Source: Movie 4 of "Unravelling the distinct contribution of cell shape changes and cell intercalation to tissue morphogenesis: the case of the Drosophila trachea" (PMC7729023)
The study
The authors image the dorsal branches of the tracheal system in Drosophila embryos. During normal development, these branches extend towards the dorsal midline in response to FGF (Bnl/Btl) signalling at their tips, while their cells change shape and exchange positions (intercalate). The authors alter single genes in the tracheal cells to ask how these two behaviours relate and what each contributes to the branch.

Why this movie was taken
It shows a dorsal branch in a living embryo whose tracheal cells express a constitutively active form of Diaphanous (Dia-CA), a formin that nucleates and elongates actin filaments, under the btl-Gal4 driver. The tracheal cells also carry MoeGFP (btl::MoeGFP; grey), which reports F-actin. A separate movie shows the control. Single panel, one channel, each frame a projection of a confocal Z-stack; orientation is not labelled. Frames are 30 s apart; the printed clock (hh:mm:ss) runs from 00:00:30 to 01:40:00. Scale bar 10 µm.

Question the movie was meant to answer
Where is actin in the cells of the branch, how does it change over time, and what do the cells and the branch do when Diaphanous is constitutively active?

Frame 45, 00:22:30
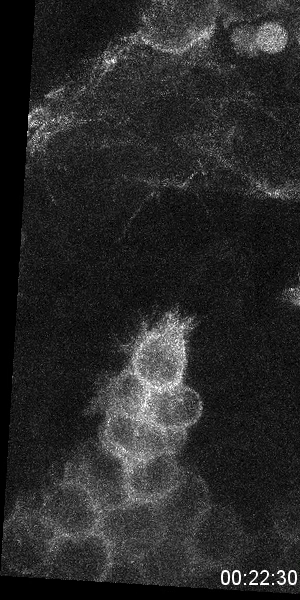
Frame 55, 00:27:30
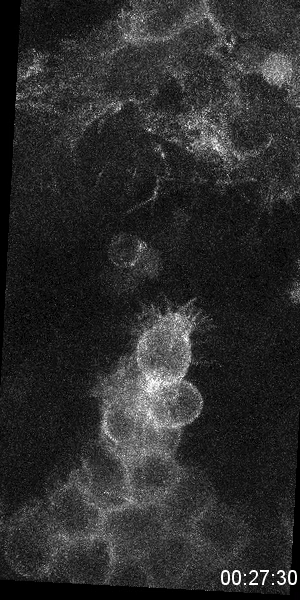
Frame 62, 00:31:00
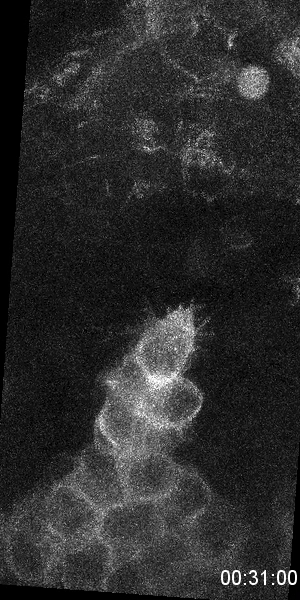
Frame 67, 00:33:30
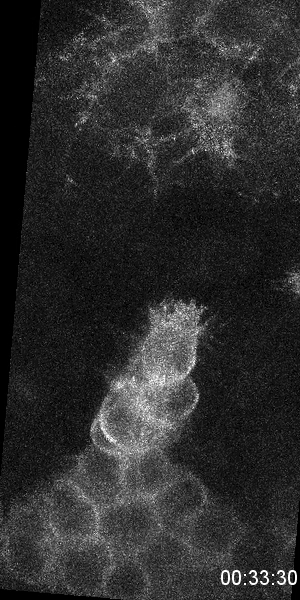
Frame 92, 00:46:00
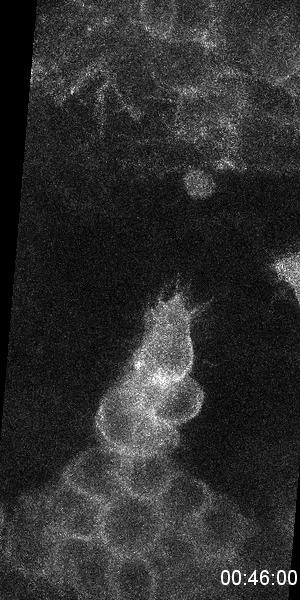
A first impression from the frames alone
The branch lengthens much more than its tip closes on the distal sheet. Seen, estimated by eye: the branch grows by roughly 12 µm, but the dark gap between tip and sheet edge shrinks by only about 3 µm. Up to about 01:00:30 the gap hardly changes while the tip moves away from the base. Later the base cells lie farther from the sheet edge than before. Inference: part of the extension may reflect surrounding tissue elongating, or the base and sheet moving apart, rather than active tip advance. That would also offer a passive pull that could unpair the stalk. The notes measure growth only from the stalk base, so they miss this. Caveat: the sheet edge changes with focus and the field appears re-aligned.

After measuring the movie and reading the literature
Branch lengthens more than its tip gap closes
In one fly embryo whose airway cells make an overactive actin-building protein, an airway branch lengthens by about 10 micrometres while its tip gains only about 3 to 4 on the tissue edge ahead, because edge and branch base move apart, as expected while the skin closes over the back; the cause is untested, and joins between recordings add to the apparent growth.

The cause could not be tested: the skin is unlabelled in this film, no second Dia-CA movie was available, and Z-stacks are not supplied. What can be tested is the geometry, in one branch of one embryo.

During dorsal closure the embryo's flank skin stretches towards the back while airway branches grow the same way. Length measured from the branch base mixes tip advance with movement of surrounding tissue. The first reader saw that this branch lengthens much more than its tip gains on the sheet ahead.

The net observation holds. From frame 45 to 200 the branch grows 10.2 µm and the gap shrinks 3.3 µm. With seven definitions of the sheet edge, gap closure is less than half of growth in six and two thirds in one. The firmest interval runs between two periods with a sharp edge, frames 121-125 and 143-147: growth 4.7-4.8 µm, gap closure 0.2-1.2, and base-to-sheet separation 3.5-4.5, in seven of seven.

Three results go against a simple reading. First, the film joins separately centred recordings. At 142/143 the tip gains 2.9 µm in one nominal 30 s step and a filopodial crown appears; joins supply 3.7 µm of growth in all. Without joins growth is 7.2 µm, and the gap change runs from -3.9 to +2.2 µm depending on edge definition. Second, in the final continuous clip, 143-200, growth is essentially all gap closure, so the mismatch ends. Third, control Movie 3 does not repeat it: of about 9.5 µm growth, about 8 closes the gap, though that embryo is not stage-matched and its edge is often unreadable. In control Movie 1 the tip outruns the labelled skin by about 100 px over frames 40-80, so that normal tip does not simply ride on it.

The best account is that the leading edge retreats from the trunk while the tip follows, and that the tip gains on it when the edge stops. Edge retreat is documented (PMC9148979), and so is tip migration right behind it (PMC13260368). The latter also reports trunk and skin moving together, which predicts less separation than seen here. Either closure stretches the skin between them, or the Dia-CA trunk lags, or focus exaggerates it. Whether the skin pulls the branch is undecided; the distal share of growth, 64% against 57% for uniform stretch, does not discriminate.

The source paper shows the sheet in Figure 3d but measures branch length only from the trunk (Methods; Fig. S1). The finding is a useful caution about frames of reference and a new case of known tissue coordination.

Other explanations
1. Focus, re-centring and joins as the main cause (about 25%). For: Methods describe re-centring, Z-projection, concatenation and StackReg; the joins give 3.7 of 10.2 µm growth; join-free gap change ranges -3.9 to +2.2. Against: separation is positive in 7 of 7 definitions with or without joins, and 121 and 143 are both sharp.
2. Passive stretch of the branch (about 20%). For: growth to about 142 goes with trunk-sheet separation. Against: later growth is gap closure; stalk cells stay round; filopodia persist; in control Movie 1 the tip outruns the epidermis. Growth is 64% distal against 57% expected from uniform strain, too close to discriminate.
3. Dia-CA trunk lags behind the epidermis (about 15%, not exclusive). For: more separation here than in control Movie 3. Against: n = 1 each, not stage-matched, and the control comparison is partly unreadable.
4. Rescaling by StackReg (under 5%): cells keep similar size by eye; not measured.

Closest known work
Nearest: PMC13260368 (opened by passages): branch tips migrate right behind the epidermal leading edge; trunk and epidermis shift dorsally together by adhesion to a common matrix; branches can pull on trunks when adhesion is weakened. Same: coordinated trunk, branch and leading edge. Differs: no Dia-CA in the passages read; it asks what moves the trunk, not how much branch growth follows the edge. Left as new: only the partition of growth into gap closure and trunk-edge separation in one Dia-CA branch.
PMC9148979 (opened by passages): leading-edge displacement and epidermal stretch; no trachea in the passages read.
PMC7729023 (source, opened): growth from the trunk only.
Caussinus et al. 2008: known only through citation in PMC13260368; not opened. Searches in checks showed no report of this partition.

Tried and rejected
Single-threshold sheet edge before frame 121: readings differ by 1-5 µm and more, so seven definitions are now reported. Join-free gap change: no stable sign. First control tip detector hit its limit at y=130 and was replaced by a width-based one, which on the main movie also finds the 142/143 jump (about 23 px). Control sheet detector often failed at its 170 px limit. Movie 1: four epidermal patches and two steps gave -54 to -64 px, but base patches disagreed (-51 to +3), so epidermis-to-base strain is not given. The neighbouring branch's tip could not be tracked consistently.

